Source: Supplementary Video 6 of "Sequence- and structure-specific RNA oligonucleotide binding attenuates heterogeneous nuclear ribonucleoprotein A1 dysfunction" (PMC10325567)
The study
The authors use a light-controlled form of hnRNPA1 (A1) in cultured human HEK293T cells to model A1 self-association, and test what added RNAs do to it. Three 27-nucleotide, 2'OMe-modified hairpin RNA oligonucleotides, MAX, MED and LOW, are named by their published affinity for A1.

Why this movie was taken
It is the MED (middle affinity) condition in a live-cell series that also includes untreated, transfection-reagent-only and other RNA conditions. Cells express OptoA1 (Cry2PHR-A1-mCherry); Cry2PHR is the blue-light-responsive part. The grey signal is mCherry, so it reports OptoA1. MED was transfected before imaging; the dose in this movie is not stated (the main figure uses 1.0 µM). Blue light (465 nm) was on throughout except for brief pauses to image. Widefield, 40x oil, single panel. Printed clock 0 to 240 min; 25 frames, so probably about 10 min apart. Scale bar 10 µm.

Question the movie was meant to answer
In cells given MED, does the distribution of OptoA1 change during blue-light stimulation, and if so when and where?

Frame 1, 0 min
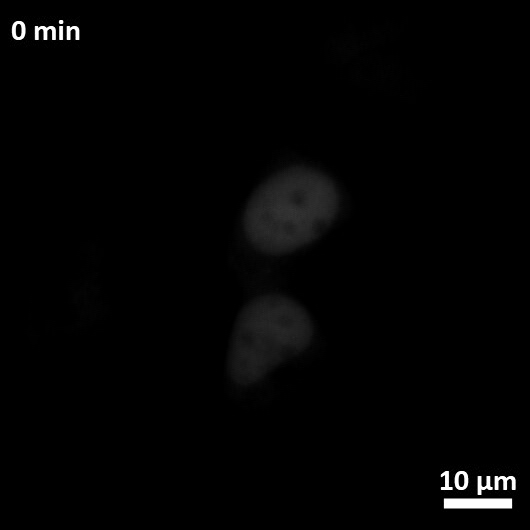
HnRNPA1 is a mainly nuclear RNA-binding protein that packages and helps splice transcripts. Two RNA-recognition motifs grip RNA, a flexible low-complexity tail makes weak contacts with other A1 molecules, and a transport signal lets the protein shuttle while import by transportin keeps most of it in the nucleus. In OptoA1, blue light makes the Cry2PHR domain oligomerize, raising the local concentration of A1 so that its own weak contacts can build clusters; in the dark, Cry2 reverts within minutes. RNA could act either way, occupying A1 and keeping it soluble, or bridging several molecules together. The experiment asks which outcome, if either, appears in cells carrying the MED hairpin.

At the start, OptoA1 is in its dispersed, nuclear state. The mCherry signal fills two neighbouring nuclei, one oval and one indented on one side, smoothly and without visible puncta, while the cytoplasm around them is barely detectable. Each nucleus contains a few rounded areas poor in OptoA1, probably nucleoli, from which A1 is largely excluded in other cells. The upper nucleus is slightly brighter, suggesting somewhat more OptoA1, which could lower its threshold for clustering. MED itself is unlabelled, so its uptake by these two cells cannot be seen.

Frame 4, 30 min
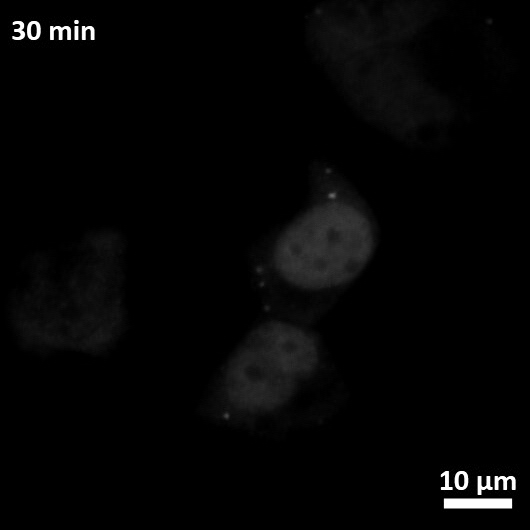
OptoA1 has begun to assemble in the cytoplasm, while the nuclear pool stays dispersed. About five faint puncta lie between the two nuclei by 10 min. Only one or two are in view at 20 min and three at 30 min, but those are brighter, and the brightest of all sit in the cytoplasm capping the upper nucleus and at the far end of the lower cell. This suggests that clusters gain material by recruitment or fusion, though 10 min steps cannot follow individual ones.

Both nuclei remain smooth around their OptoA1-poor areas despite holding far more protein, so concentration alone does not set where clustering starts. That is usual for OptoA1: without added RNA it clusters only in the cytoplasm, whereas its low-complexity domain alone, lacking the RNA-recognition motifs, is not confined in this way [PMC7998649]. Bound nuclear RNA is therefore the likely buffer. MED could be bridging OptoA1 in the cytoplasm, but Cry2 oligomers alone, stress granules or endosomes carrying transfected material are alternatives.

Dim neighbours also become visible, probably from rising OptoA1 expression with some focus change. The upper one shows two abutting nuclei, so it may be one binucleate cell or two tightly apposed cells.

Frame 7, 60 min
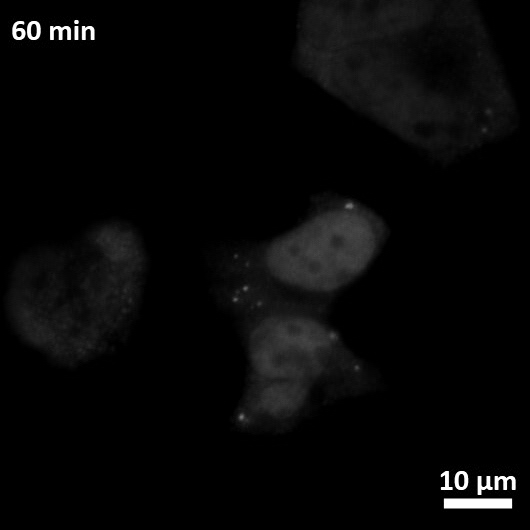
OptoA1 clustering is spreading through the cytoplasm, while both bright nuclei still show no clear internal puncta. The patch between the nuclei goes from about three spots at 30 min to six or more at 60 min, mostly in the last 10 min, and the lower cell gains spots along its far side. This fits continued nucleation under light, each cluster staying small and separate. However, the bright spots capping the upper nucleus and at the lower cell's tip faded at 40 min and were bright again by 60 min, so movement through focus contributes, and my earlier inference of growth from brightness is less secure.

The dim neighbours also carry a few peripheral spots, so visible clustering does not require high total OptoA1. Local cytoplasmic conditions may matter more, though transfection-related endosomes remain possible.

By 60 min the lower nucleus is creased into two lobes, probably folded as its cell changes shape. It still retains OptoA1, which argues against envelope breakdown.

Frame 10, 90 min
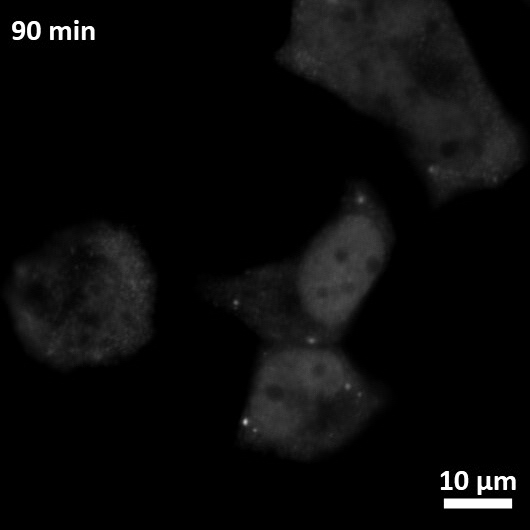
OptoA1 clustering has stopped spreading in the bright pair despite continued blue light: a handful of cytoplasmic puncta persist, and both nuclei remain free of clear ones. The group beside the upper nucleus falls from six spots to two by 70 min, shows about four at 80 min and one clear spot at 90 min, so the steady nucleation I proposed at 60 min is not sustained. That partial return at 80 min favours clusters passing through focus, although dissolving and merging remain possible; the survivor is not brighter, giving merging little support. The spot capping the upper nucleus vanishes at 70 min, is faint at 80 and bright at 90 min, which fits focal movement too.

The cells are actively remodelling. The upper nucleus turns upright as its cytoplasm draws into a pointed extension, showing that the patch belongs to this cell. The lower nucleus loses its crease by 70 min, so that fold was transient. Its cell's tip keeps a punctum throughout, so some assemblies probably survive this motion.

Elsewhere the cytoplasm is becoming granular. The left neighbour's rim brightens into fine granules, and the upper neighbour gains small spots along its advancing lower edge.

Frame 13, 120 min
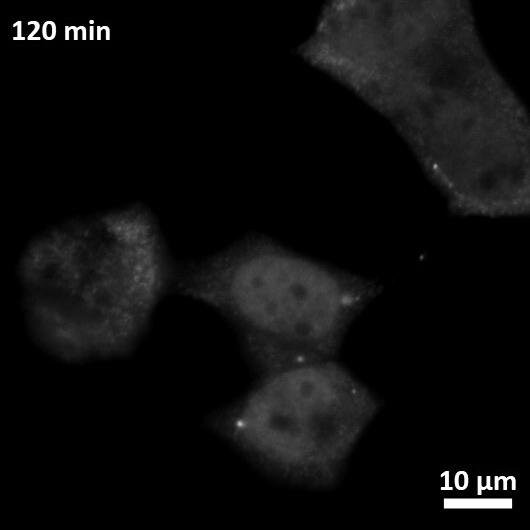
By two hours of blue light, OptoA1 in the bright pair keeps a few cytoplasmic puncta, with no sustained rise in number and no clear clusters inside either nucleus. Nuclear A1 therefore remains dispersed under prolonged Cry2 activation, probably buffered by nuclear RNA. This is not a MED effect in itself: nuclei also stay smooth in the paper's untreated movie. The neighbours behave differently, as the upper one gathers fine granules at its corners and lower margin.

In the lower bright cell, the tip punctum blurs at 100 min and is indistinct at 110 min while those on the opposite side sharpen, then the pattern reverses at 120 min. This fits clusters at different heights passing through focus, so the decline I described at 90 min need not mean dissolution.

The upper bright cell is repolarizing: its nucleus swings from upright to horizontal, mostly between 100 and 110 min, and a punctum reappears at the same nuclear pole, probably the former cap cluster carried along. By 120 min a lone punctum lies beyond that pole, along a faint strand, possibly OptoA1 in a retraction fibre. The cell's opposite extension reaches the left neighbour, whose granular signal concentrates on the facing side.

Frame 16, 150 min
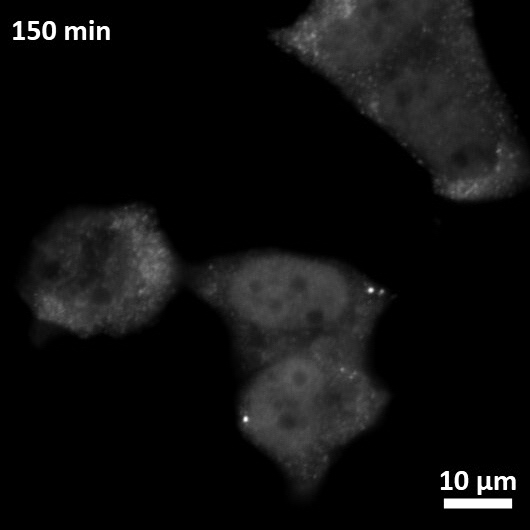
OptoA1 clustering is growing in the upper neighbour, while the bright pair mostly carries its existing clusters along as the cells remodel. The neighbour's fine granules roughly double in number along its margins between 120 and 150 min and hold a rising share of its signal at every step, too steady a climb for focus alone. Visible nuclei show no clear internal puncta after two and a half hours of light.

The lower bright cell's tip punctum blurs at 130 min, then is sharp and bright at 140 and 150 min, so the repeated fading is mostly focal, although some growth is possible. By 150 min it lies at the cell's rounded margin: the cell has withdrawn that tip and extended a process elsewhere.

The upper bright cell's lone outlying punctum is gone by 130 min, when a spot sits just beyond the cell's own point. This suggests the retraction fibre was drawn back with its cluster. By 150 min that point holds one bright and one smaller punctum, perhaps including the former cap cluster. The puncta between the nuclei, two at 140 min, are absent at 150 min, probably moved out of focus, while fine granules appear in the lower bright cell's cytoplasm.

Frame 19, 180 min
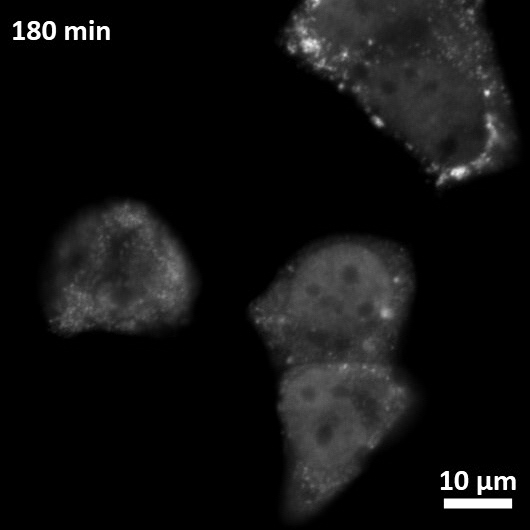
OptoA1 clustering now accelerates in the upper neighbour. Its fine peripheral granules become brighter puncta by 160 and 170 min, then clumps a micrometre or more across by 180 min. Punctate material holds about five times the share of its signal that it did at 150 min, and rises fastest in the last 10 min, while the nuclear outline stays readable, so focus cannot explain it. Its diffuse nuclear signal does not fall, so the clusters probably draw on cytoplasmic and newly made OptoA1. The clumps line its margins and corners as it narrows, so crowding of cytoplasm may help existing clusters meet and coalesce. Stress granules are plausible, since OptoA1 clusters contain the stress-granule protein G3BP1 in other work [PMC7998649]; loaded endosomes remain possible.

The response differs between cells. The left neighbour, separated from the upper bright cell by 160 min, stays finely granular. In the bright pair, the upper cell retracts its point and draws the paired puncta back beside its nucleus, while the lower cell's marginal punctum fades and small granules gather along its margins and the junction. All visible nuclei still lack clear internal clusters, so high nuclear OptoA1 does not predict strong clustering.

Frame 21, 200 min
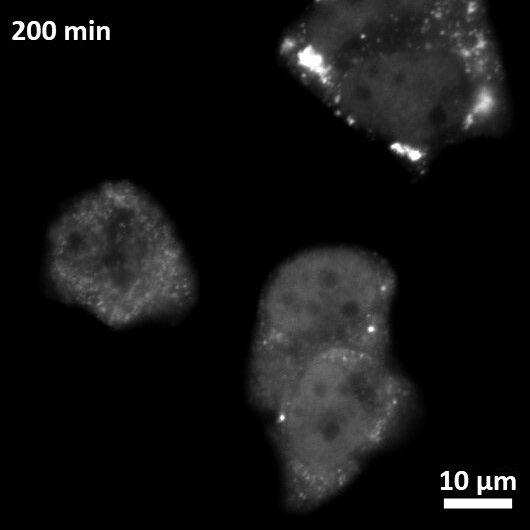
OptoA1 in the upper neighbour is condensing from many peripheral granules into a few large masses. The clumps at its corners brighten by 190 min and become much brighter, compact masses by 200 min, the largest about 5 µm long, while the rim between them loses most of its granules. Gathering of existing clusters therefore probably contributes, alongside any fresh recruitment. The nuclear signal does not fall and is about a tenth higher by 200 min than at 180 min, so the masses are not visibly draining the nuclear pool; continuing synthesis may supply both. The masses stay irregular instead of rounding up, which suggests adhering clusters more than freely fusing droplets; clustered endosomes remain possible. Their position at cell corners argues against a single aggresome beside the nucleus.

Other cells still respond weakly. The left neighbour remains finely granular. The upper bright cell loses its point by 190 min and extends alongside its partner, its perinuclear punctum sharpening. Another punctum appears where the pair meet at 200 min, its origin unclear. Visible nuclei show no clear clusters.

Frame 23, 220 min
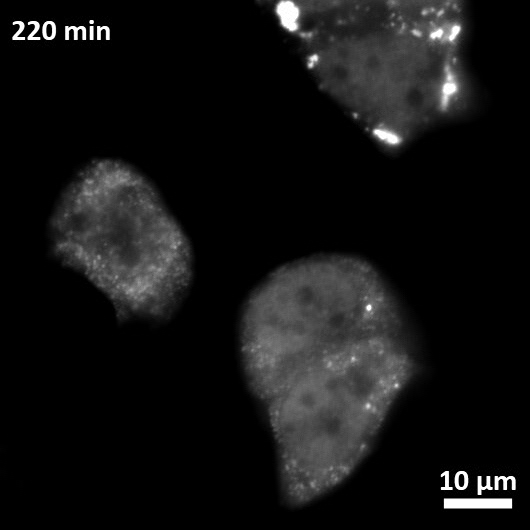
OptoA1 in the upper neighbour keeps consolidating: neighbouring clusters are joining into fewer, denser masses. The two-lobed mass at its lower corner shortens from about 5 to 4 µm as it becomes one continuous bar by 210 min, and the left-corner mass loses its ragged edge by 220 min, though it now reaches the border of view. On the opposite side, a diffuse patch tightens into a bright core with a strand along the margin, while nearby granules give way to larger clumps. This smoothing weakens my 200 min view that the clusters only adhere. They may fuse slowly, like a viscous condensate, although saturated signal could hide internal gaps and packed endosomes remain possible. The diffuse nuclear signal rises by about a quarter over the same 20 min, so the cell is still accumulating OptoA1 while its masses compact, and the nucleus is not their net source.

Elsewhere clustering stays fine-grained. The left neighbour's lower edge pulls inward, and the lower bright cell's side extension, prominent at 210 min, shortens by 220 min. The pair's junction punctum blurs at 210 min and disappears, but the upper cell's persists. Visible nuclei still lack clear clusters.

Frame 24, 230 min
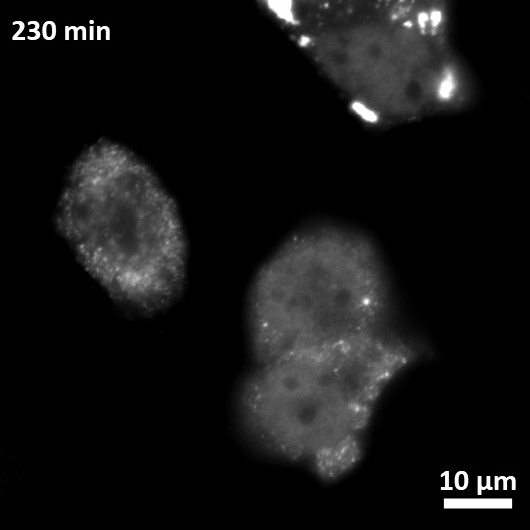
OptoA1 in the upper neighbour is still compacting, and its large masses travel with the cell as it pulls back its lower corner by about 4 µm. The corner bar stays attached to the retreating margin and becomes a smooth-sided rod, while the small granules beside it are no longer visible, probably absorbed or out of focus. On the opposite side, the core and its strand shorten into one blurred mass, and the ragged clump near the left corner tightens into a single spot. The rod keeps its elongated shape through this movement, so the masses probably behave more like a stiff gel than a readily flowing liquid, although membrane-bound material could hold that shape too.

The lower bright cell withdraws its long tip and rounds up, gathering granular cytoplasm into a blunt lobe. Its crowded granules have not merged, so crowding alone is not enough over 10 min. The upper cell's punctum persists, and the left neighbour straightens its indented edge but stays granular. Visible nuclei still lack clear clusters.

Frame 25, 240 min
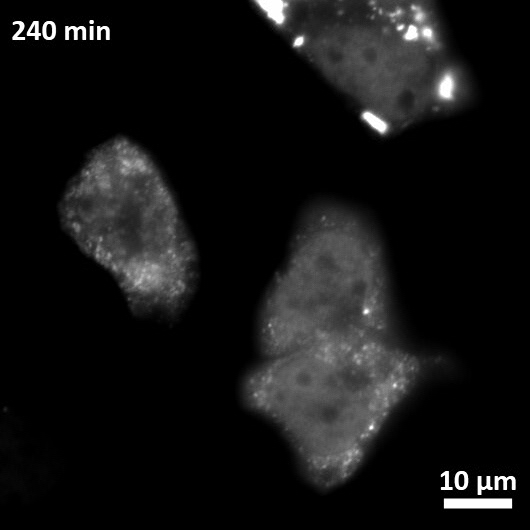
OptoA1's large assemblies in the upper neighbour hold together while its lower corner pushes back out by about 2 µm. The rod rides with that margin and keeps its length and straight sides, now through both retraction and advance, which supports a stiff, anchored, gel-like or membrane-bound body. Near its upper edge, the paired masses shift by a few micrometres yet stay side by side and about as large, still not merged into one; further clumps lie beyond them. Neighbouring masses therefore do not fuse readily on this timescale.

The lower bright cell respreads into an angular shape. Its blunt lobe opens out and the crowded granules separate along the margins, so they had not stuck firmly together. The upper bright cell elongates with its perinuclear punctum intact, and the left neighbour indents again but stays granular.

Over four hours, OptoA1 therefore shifts from dispersed to cytoplasmic puncta within 10 min, but forms large masses only in the upper neighbour, after about 160 min. Visible nuclei never show clear clusters. The paper's untreated and reagent-only movies show large masses earlier, by about 70 and 40 min, which would fit MED delaying clustering, but one movie of each, with cells expressing different amounts, cannot establish it.

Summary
HnRNPA1 shuttles between compartments but is mostly nuclear. Blue light makes Cry2PHR oligomerize, bringing A1's low-complexity tails close enough to self-associate; RNA could buffer or bridge them. At 0 min OptoA1 is dispersed in two nuclei and largely excluded from probable nucleoli. Faint cytoplasmic puncta appear by 10 min and are fewer but brighter at 30 min. From 60 to 150 min the bright pair keeps only a few puncta, which fade and return as cells remodel, partly through focus. Signal rises in all cells, nearly sevenfold in total for the bright pair, and dim neighbours become visible with fine cytoplasmic granules, probably reflecting continued OptoA1 expression. The upper neighbour, which holds two nuclei and may be two cells, gains granules from about 120 min. Between about 160 and 200 min these give way to large masses at its margins, which compact through 230 min; one becomes a rod that rides with the moving edge. Nearby cells stay finely granular. Visible nuclei show no clear clusters through 240 min, as is usual for OptoA1 [PMC7998649], perhaps because nuclear RNA buffers A1.

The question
Yes, OptoA1's distribution changes in MED-transfected cells. It goes from smooth nuclear signal (0 min) to cytoplasmic puncta by 10 min, clearer at 30 and 90 min, then to widespread cytoplasmic granules (150 min) and, in the upper neighbour, large marginal masses from 180 min, prominent at 220 and 240 min. Nuclei stay free of clear clusters. The movie answers when and where fairly clearly for these few cells, although focus changes limit counting. Set beside the paper's other movies, large masses come late here: they appear by about 70 min in the untreated movie and 40 min with reagent only. MAX cells stay mostly finely granular, and one LOW cell has large masses by 90 min. That order would fit affinity-dependent restraint, but one movie per condition, variable expression and invisible uptake mean it cannot show that MED is the cause.

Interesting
First, OptoA1's nuclear dominance weakens: the bright pair's cytoplasm is about a tenth as bright as the nuclei at 0 min and matches them by 240 min. Nuclear signal roughly doubles meanwhile, so the cytoplasmic gain is not simply nuclear loss. Import may be outpaced by synthesis, or clusters may trap A1 in the cytoplasm. Moderately sure, since cell thickness, focus and overlap contribute. Confocal nuclear-to-cytoplasmic ratios with cycloheximide, and a dark control, would test this.

Second, the upper neighbour forms large masses while nearby cells do not, and it was not the brightest at the start. A threshold in cytoplasmic OptoA1, MED dose or stress could explain it. Untreated cells also differ from one another, so uneven MED uptake is not needed. The difference is clear, its cause a guess. Labelled MED, a G3BP1 marker and many tracked cells would separate these.

Third, the upper neighbour's rod stays straight and about 4.5 µm long as its margin retreats and advances (230 to 240 min). It may be gel-like, fibrous or membrane-bound. Elongated masses also form in the untreated movie, so the shape is not specific to MED. The shape is fairly certain, though saturated; the material is unknown. FRAP, reversal in darkness, endosome markers and electron microscopy would test it.

